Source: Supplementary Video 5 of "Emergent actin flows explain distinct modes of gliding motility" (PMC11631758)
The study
The authors ask how the thin layer of actin filaments and myosin motors between the plasma membrane and the inner membrane complex is organised in this single-celled parasite, combining live imaging with a mathematical model of filament movement on the cell surface.

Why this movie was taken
To look at actin when filament turnover is reduced. A live extracellular type I RH tachyzoite expressing Halo-tagged actin (ACT1) at low level, labelled with Janelia Fluor HaloTag dye, was treated briefly with 1 µM jasplakinolide, which stabilises actin filaments. Single greyscale panel; brighter means more labelled actin. Imaging is inclined-sheet ('dirty TIRF'), so actin inside the cytoplasm can show as well as surface actin, and structures can leave the lit zone. The clock is min:s, 00:00 to 00:17 over 200 frames (roughly 0.09 s apart, calculated). Scale bar 5 µm. The cell's anterior and posterior ends are not marked; the exact dye density is not stated for this movie.

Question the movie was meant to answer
Where is the labelled actin in a parasite with stabilised filaments, and does its distribution change over seconds?

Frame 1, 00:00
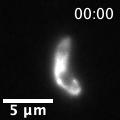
The system is a single Toxoplasma tachyzoite, which glides without changing shape by means of a motor layer only tens of nanometres thick. Between the plasma membrane and the inner membrane complex, myosin A, anchored to the inner complex, pushes actin filaments along. Filaments coupled to surface adhesins transmit that force to the substrate. From other work, parasite actin turns over fast: purified filaments can grow long but treadmill and disassemble rapidly (PMC10902351), and formin FRM1 at the apical tip supplies the actin for gliding (PMC6372287). Turnover therefore limits how far a filament travels before it disassembles. Jasplakinolide lengthens filament life, so this experiment asks where actin goes when motors can keep moving it.

At time zero, the crescent-shaped parasite, about 6 µm long, already holds its labelled actin unevenly. ACT1 is most concentrated in the mid-body, continues as a narrow band along the convex side, and curls around one end to a small bright spot. The opposite end is dimmer and smoother, perhaps mostly unpolymerised or sparse actin, with a ragged border against the dense region. The dark pocket on the concave side may be an organelle such as the nucleus, or surface outside the lit zone. One frame cannot show flow, nor which end is apical.

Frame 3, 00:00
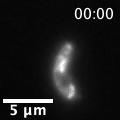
The parasite is probably rolling or tilting about its long axis, turning a different part of its actin layer into the lit zone. Within about 0.2 s (calculated) both ends shift by several tenths of a micrometre and the curled end swings inward, so the whole cell is moving, whether by its own motility or as a loosely held body. Meanwhile the mid-body actin narrows to a compact patch, the convex-side band fades, and ACT1 at the curled end goes from a loop to a short bar along one edge. A small brighter spot also appears at the formerly smooth tip.

Myosin could carry filaments only a fraction of a micrometre to about a micrometre in this time, and jasplakinolide opposes disassembly, so losing most of the band through either route seems unlikely. The convex band in the earlier note was therefore probably partly a matter of viewing angle. What persists is enrichment in the mid-body and at the curled end, with sparser actin between; directed flow remains unproven.

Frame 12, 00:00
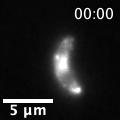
The parasite appears to slide a thin, actin-rich process out from its curled end. A narrow ACT1 streak emerges there, soon separated from the cell by a dark gap, and its far tip advances about 1.7 µm in 0.5 s (calculated), first at roughly 4 µm/s and then more slowly, until it lies just over 2 µm from the cell. The gap may be an unlit stretch of the same process. The early pace matches the 4.6 µm/s at which Toxoplasma myosin A moves actin in vitro (PMC10185354), so motors probably push a stabilised bundle past the end of the body.

The streak then disappears as a separate object, and the end gains a beaded bar that becomes a compact bright spot. The tip's shift of about 1.6 µm within 0.09 s is far too fast for motors or disassembly, so the process probably swings or folds back. In earlier work, jasplakinolide induced actin-rich projections at the apical tip (PMC3188518), so this end is probably apical. A posterior actin tail or a free fragment remains possible.

The mid-body patch changes shape, broadens and brightens, but its sharp border with the sparser region persists. Actin enrichment there is real, though the brightening could come from movement within the illumination.

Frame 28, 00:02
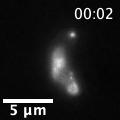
The parasite first appears to pass a stabilised bundle from its curled end along the convex side into the mid-body. Within about 0.4 s (calculated), an ACT1 streak sweeps beneath the end, lies against the convex margin as a continuous band, and merges with the mid-body patch, which peaks in brightness and then shrinks back. The sweep is faster than myosin A alone, so swinging or rolling contributes. The band closely resembles the one at time zero, which was therefore probably a passing bundle rather than only a matter of viewing angle.

About a second later ACT1 dims throughout the mid-body and the smoother end disappears, probably as the body tilts or lifts, yet a compact spot lies about 2 µm beyond the visible body, just past where that end's tip was. It may be a bundle projecting beyond this tip, or actin fixed at a tip whose connecting stretch has left the lit zone; a detached fragment remains possible. It weakens the earlier assignment of the curled end as apical, because either end could carry such a bundle.

At the curled end, the bright bar spreads into a rounder, weaker patch, and small ACT1 puncta appear along the concave edge. Their shift of about 0.7 µm toward the mid-body within a few tenths of a second could be flow or successive lighting by tilt.

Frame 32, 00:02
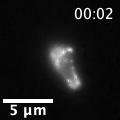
The parasite brings the isolated actin back onto its body, probably as a bundle that projected past the tip folds in or is carried back while the cell tilts. The ACT1 spot closes about 1.7 µm in two consecutive steps of 0.8-0.9 µm, each within 0.09 s (calculated), and joins the concave edge of the body's far end. That is about 10 µm/s, twice the speed of myosin A in vitro (PMC10185354), so motors alone are an unlikely cause and swinging or tilting must contribute. The rejoining favours attached actin over the detached fragment considered earlier. The cell also looks shorter, which for a body held in shape by subpellicular microtubules and inner membrane complex probably means foreshortening.

Dense actin now forms an arc from this spot to the convex side, bordering a sparser, finely mottled region. Stabilised actin thus remains regional, although the arc could be the mid-body border seen from a new angle. At the opposite end, ACT1 resolves into patches along both margins, probably surface actin. Puncta on the concave edge change brightness without a steady advance, weakening the earlier hint of flow.

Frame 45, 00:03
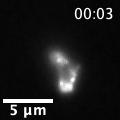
The parasite appears to carry the bundle that rejoined its far end along the concave margin, into the curled end and out again as a process. A beaded ACT1 line first covers that margin; its rear then fades toward the curled end, which fills, and within about 0.1 s (calculated) a thin process emerges there. The process reaches about 1.5 µm past the end, swings sideways through at least 90° in about 0.4 s, and vanishes while pointing to the concave side. A bright strip with a faint outward tip next lies along that margin, as if the process had folded back. Drag on a bundle anchored at its base, or rotation of the whole body, would explain such a sweep; filament assembly alone would not.

This order suggests actin moving from the far end to the curled end, around it, and starting back. The continuous, attached process makes a free fragment unlikely and revives the earlier apical reading of this end, though a posterior tail still fits.

ACT1 now dominates the curled end while the opposite region shrinks and dims. Folding and tilt could cause both, so myosin-driven accumulation is possible but unproven. The sparser zone persists between the two enriched regions.

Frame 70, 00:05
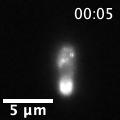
The parasite now moves the stabilised bundle off its curled end, past the sparse middle and into the opposite region. Within about 0.25 s (calculated), the ACT1 strip clears the end and its rear closes on the mid-body, where the labelled actin signal rises by roughly 60%; a line of actin then reaches that region's pointed tip. Gain in one region as the strip leaves the other favours transport over a strip simply going dark. The rear moves at roughly 7 µm/s, somewhat above myosin A's in vitro speed, so the cell's straightening and rolling probably add to it.

For about a second afterwards, ACT1 at the formerly curled end is grainy and moderate. A bright patch over 1 µm long then appears beside this end, on the margin opposite the one the strip used, narrows toward the tip, briefly forms a point there, and fills a rounded cap about 1.5 µm long. Disassembly and regrowth would be too slow for this. The patch may be a bundle returning along a face outside the lit zone, but its passage is not visible, and rolling of an off-axis bundle into view remains an alternative.

The body straightens to about 5 µm and the sparser middle persists. The opposite region settles into shifting puncta. With a bundle reaching its tip, the earlier apical reading of the curled end weakens again.

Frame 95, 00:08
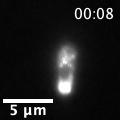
The parasite sends a stabilised bundle out of its cap, past the sparse middle and beyond the opposite end. Early on, the cap's arm along one margin lengthens over about 0.3 s (calculated) into an ACT1 line about 3 µm long. Its rear then leaves the cap while its front passes the opposite tip by up to about 1 µm. Both ends of the line move away from the cap, so it is exported rather than retracted. They travel at roughly 7-9 µm/s, faster than the 4.6 µm/s of myosin A in vitro (PMC10185354), so swinging of a stiff line probably adds to sliding. The line stands off the body at its far end and then vanishes, leaving a short horn on the cap and a spot beside the opposite region. Jasplakinolide makes disassembly an unlikely reason; leaving the lit zone is more likely.

The cap itself stays for about 2 s, so it holds much more actin than this one bundle, and the earlier idea that a passing roll or a folded projection lit it weakens. It briefly dims and spreads, then recovers within about 0.4 s, too quickly for ordinary turnover. Patches in the opposite region keep rearranging, so actin remains mobile there too.

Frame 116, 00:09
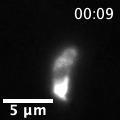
The parasite appears to return a stabilised bundle from the opposite region to its cap. About 1.1 s in (calculated), a short ACT1 bar stands off one margin of the opposite region. Its leading end advances toward the cap at roughly 4-5 µm/s, close to myosin A's speed in vitro, passes beside the sparse middle and joins the cap within about 0.35 s. On arrival the cap shows two arms along its margins, and ACT1 there nearly doubles, while the opposite region loses its puncta and dims. That is what delivery would produce, although the straight body becomes a crescent at the same moment, so rolling must contribute. The bundle came in along the margin opposite the one used by the outgoing line at 00:06. Actin may therefore circulate, out along one side and back along the other.

Earlier in this interval, the cap shrank to a dim, two-lobed patch and recovered within about 0.3 s. This second rapid loss and return favours movement through the lit zone over breakdown and reassembly. After the bundle's arrival one arm fades and a short point forms at the cap's end, perhaps a bundle pushing out membrane.

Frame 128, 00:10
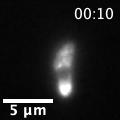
The parasite now appears to send a stabilised actin bundle out of its main store, past the sparse middle and toward the opposite end. Within about 0.2 s (calculated) the cap becomes V-shaped, and an ACT1 line over 1 µm long extends from one arm. Its far tip then advances about 0.8 µm in 0.17 s, roughly 5 µm/s and close to myosin A's speed in vitro. Next the line leaves the cap and a short bar lies along the opposite region's margin. This order favours transport from cap to opposite region, like the line at 00:06, but now along the margin that carried a bundle inward about a second before.

The line stands off the convex side, leaving a gap. A stiff bundle probably slides straight off the curved body, tenting the plasma membrane, though a swinging projection folding back could look similar.

The cap ends smaller and rounder, consistent with actin export, while the point at its tip is gone. The bar soon fades to a spot, so the bundle's fate is unclear; the straightening body suggests continued rolling.

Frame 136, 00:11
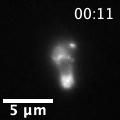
The parasite keeps tilting or rolling while small actin bundles or clusters probably slide through the sparse middle along its surface. ACT1 in the cap shrinks to one margin and then to a small tip spot, but much of the cap's brightness is back about 0.1 s later (calculated), far too fast for stabilised filaments to rebuild. The recovery is incomplete, so export at 00:10 remains possible but cap shrinkage alone cannot show it.

While the cap is dim, one punctum appears in the middle, then one lies about 0.45 µm nearer the tip spot. If they are the same, that is roughly 5 µm/s, within myosin A's reach and toward the cap, as for the bundle at 00:09. Puncta later lie along the other margin, as rolling could also produce.

At the opposite end, a bright spot like that at 00:02 appears more than 1 µm beyond the visible tip, then moves about 1.6 µm toward the cap in 0.17 s while the cell foreshortens to about 5 µm or less. At about 9 µm/s it outpaces myosin A, so tilting or folding contributes. It appears less than a second after a bundle reached this region, so it may be that bundle projecting past the tip and turning back; a resident store at the tip is also possible.

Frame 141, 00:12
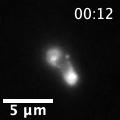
The parasite now probably carries a stabilised actin bundle from the opposite tip into the cap, along one margin of the sparse middle. Within about 0.45 s (calculated), the tip spot slides onto that margin, opens into a bar over 1 µm long, and crosses the middle. It becomes a line joined to the cap, then mostly merges with it, as ACT1 in the cap brightens and rounds. The bar's sudden lengthening outpaces myosin A, so a bundle first seen nearly end-on may have turned side-on. Its rear then closes on the cap at roughly 3-6 µm/s, within the motor's reach.

This is opposite to the outward passage at 00:10 and on the other margin, which strengthens the case for recirculation: out along one side, around the tip, and back along the other. The tip spot now looks more like a mobile bundle than a resident store.

The cell axis also swings by roughly 30°, so a pivoting projection could mimic part of this. A small punctum stays beside the middle, perhaps a lagging fragment, and the opposite region retains a rounded actin patch.

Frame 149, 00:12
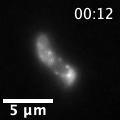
The parasite again shows a stabilised actin bundle projecting from its capped end, probably inside a membrane-covered process. An ACT1 line over 2 µm long appears within about 0.2 s (calculated), too fast for assembly or myosin A alone, so it probably swung into the lit zone. It stays attached, then shortens by about 1 µm in 0.2 s and disappears. Myosin could pull it back that fast, but folding or tilting is equally possible.

The cap turns dimmer and grainy while the process is out, then regains a compact bright spot, so part of its earlier brightness was probably this bundle folded or seen end-on. The bundle that merged with the cap just before may be the one now projecting. An apical process remains the likelier reading, though unproven.

Meanwhile the cell lengthens from about 4.4 to 6 µm as its smooth, diffuse end returns. The rounded opposite region was therefore largely a foreshortened view. Puncta on both margins of the sparse middle suggest surface actin persists there.

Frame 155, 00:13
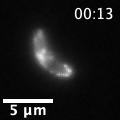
The parasite probably sends another stabilised actin bundle from its cap along the convex side into the mid-body. Within about 0.2 s (calculated), an ACT1 line almost 2 µm long extends from the cap, with a punctum beyond its far end. The line runs straight off the curved body, as at 00:10, then bends in against the margin. This favours a stiff bundle briefly tenting the membrane. Its appearance outpaces myosin A, so part of it probably swung into the lit zone, perhaps as the earlier process folded back.

The line then gives way to separate puncta as the cap detaches from the mid-body signal. Over the next 0.2 s, ACT1 brightens in a mid-body patch around a margin spot that had stayed in place. Actin may be gathering there, consistent with cap-to-body transport, although the increasingly crescent-shaped cell is probably rolling too. The patch resembles the one at time zero, so the mid-body may be a recurring accumulation site. The cap keeps actin along both margins, and the sparse middle returns.

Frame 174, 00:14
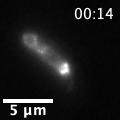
The parasite appears to carry a stabilised bundle on from the mid-body around the opposite tip and back into the cap. First the mid-body ACT1 patch brightens, spreads and shifts 2-3 µm to the opposite end within about 0.35 s (calculated), and that end lengthens into a bright, narrow taper. A spot then lies more than 1 µm beyond a foreshortened body, as at 00:02 and 00:11. Within about 0.5 s it moves back onto the concave margin and opens into a bar, and a straight line bridges the hollow to the cap, where ACT1 rises by about a quarter. The signal there becomes a pointed wedge, and a thin process finally extends beyond the cap.

With the passage from cap to mid-body just before, this sequence comes close to a full lap, out along one margin and back along the other. Several steps outpace myosin A, and the body turns from crescent to straight, about 6 µm or more long, so rolling and tilting clearly add to the apparent motion. One bundle's identity throughout is inferred, not proven.

The mid-body patch is left with small puncta, so it is a place bundles pass through rather than a stable store. The opposite end's taper resembles an apical end, so an apical cap is less certain.

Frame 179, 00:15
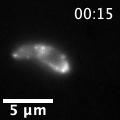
The parasite probably rolls back to its crescent view, showing that much of the cap's actin lies along the cell surface. Within about 0.45 s (calculated), the process beyond the cap fades and the compact ACT1 signal breaks into puncta, then becomes a cup with actin along both margins and a darker interior. This fits stabilised filaments between the plasma membrane and inner membrane complex.

On the concave margin, a punctum appears about 1.6 µm from the cap tip, and 0.09 s later a continuous line runs back from the cap toward the mid-body. A bundle may be starting outward again, but if this is the punctum seen nearer the tip just before, it moved at roughly 9 µm/s, too fast for myosin A alone. The process folding back, or rolling, probably contributes.

The mid-body patch begins to return with the curve before the line reaches it, so its weakening just before was probably partly orientation. A small spot also lights the opposite tip, perhaps trailing actin or a small resident store.

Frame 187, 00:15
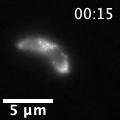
The parasite keeps a stabilised bundle along its concave side between cap and mid-body, and then loses it from that margin. At first a continuous ACT1 line spans the hollow to the mid-body and fades. A punctum near the cap is then followed 0.09 s later (calculated) by a bright bar about 1.3 µm farther out. That is roughly 15 µm/s if they are the same structure, well beyond myosin A alone, so swinging or rolling probably contributes. The bar's outer end then lies about 0.5 µm closer to the cap, and within another 0.2 s the bar is gone. Its fate is unclear: the cap keeps a bright spot, as folding back would give, but the mid-body signal also edges up, as delivery would give.

The concave margin is nearly straight while the bundle spans it, then bends inward. A stiff bundle may have tented the membrane across the hollow, although rolling could also sharpen the crescent.

The mid-body patch persists as shifting puncta, supporting regional enrichment there. The spot at the opposite tip becomes diffuse, so a persistent store there looks doubtful.

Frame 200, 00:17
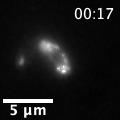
The parasite probably carries a stabilised actin bundle out past its smoother end too, possibly inside a thin process. Within about 0.2 s (calculated), this end narrows to a taper while a beaded ACT1 line carries its tip outward by just over 1 µm. That slightly exceeds myosin A's speed, and the simultaneous narrowing suggests rolling or swinging contributes. The end then vanishes, leaving a spot nearly 2 µm from the visible body, as at 00:02, 00:11 and 00:13. The spot lasts about 0.6 s and drifts only about 0.6 µm, so the connecting stretch has probably lifted out of the lit zone. The spot follows by about a second an actin line running from the cap to the mid-body, as it did at 00:11 and 00:13, so a bundle arriving from the cap is a better reading than a permanent store at this tip. With bundles projecting from both ends, neither can be called apical from projections alone.

The mid-body patch blurs as it shortens, consistent with tilt, while the cap brightens into separate puncta and the convex margin carries more between them. Over the movie, stabilised actin stays regional but rearranges within seconds, with bundles probably circulating between the ends; net accumulation at either end remains unproven.

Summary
A tachyzoite glides because myosin A, anchored to the inner membrane complex, pushes actin filaments beneath the plasma membrane. In other work these filaments turn over rapidly (PMC10902351). Jasplakinolide prolongs their life, so motors can probably carry them farther before they disassemble.

At 00:00 this parasite holds ACT1 mainly in the mid-body, along the convex margin and around one end. Bundles then repeatedly appear to leave this end, later a bright cap, and pass the sparser middle toward the opposite end: at about 00:01, 00:03-00:04, 00:06, 00:10, 00:12-00:13 and 00:15. Passages back are seen at 00:02-00:03, 00:09, 00:11-00:12 and 00:14. Between them, thin processes or isolated spots extend beyond one end or the other, as at 00:02, 00:11, 00:13 and 00:17. The cell rolls or tilts throughout, which probably explains the fastest changes.

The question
Largely. Stabilised actin is regional: ACT1 is dense in the mid-body and at one end, or forms a cap with a sparse middle. The cup at 00:15 and marginal lines favour surface actin, although cytoplasmic actin could contribute. The distribution changes within seconds, and not only by rolling. The line at 00:06 leaves the cap with both of its ends moving outward, and the cap's signal nearly doubles when a bundle arrives at 00:09. Several passages run near 5 µm/s, close to myosin A's 4.6 µm/s in vitro (PMC10185354); others are up to twice as fast or more, so swinging or rolling adds to them. Outward and return passages at 00:06 and 00:09, at 00:10 and 00:12, and at 00:13 and 00:14 use opposite margins. This fits recirculation of stabilised actin, which the study's own simulation predicts when filaments do not turn over. It is strong but not decisive evidence, because a bundle is never followed continuously on all faces. Without an untreated cell or polarity marker, the drug's effect and apical or posterior accumulation cannot be judged.

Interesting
First, most outward passages are about 2.4-2.7 s apart, with one gap near 4 s. Two cell lengths in that time is about 5 µm/s, so one bundle, or a few, may be lapping the cell at motor speed. Confidence is moderate. Sparse labelling of single filaments in fast 3D, with and without myosin A, would test it.

Second, ACT1 lines stand straight off the curved body at 00:06, 00:09 and 00:10, and processes or spots project past both ends. Stiff bundles may tent the plasma membrane and overshoot the tips before turning back. Confidence is moderate, since a swinging projection looks similar. Markers for both membranes and for the apical end would separate these.

Third, the sparse middle recurs between enriched regions. Actin may cross it quickly, or an organelle such as the nucleus may exclude cytoplasmic actin there. Confidence is moderate that it is real and low for its cause. A nuclear label and immobilised cells would help.

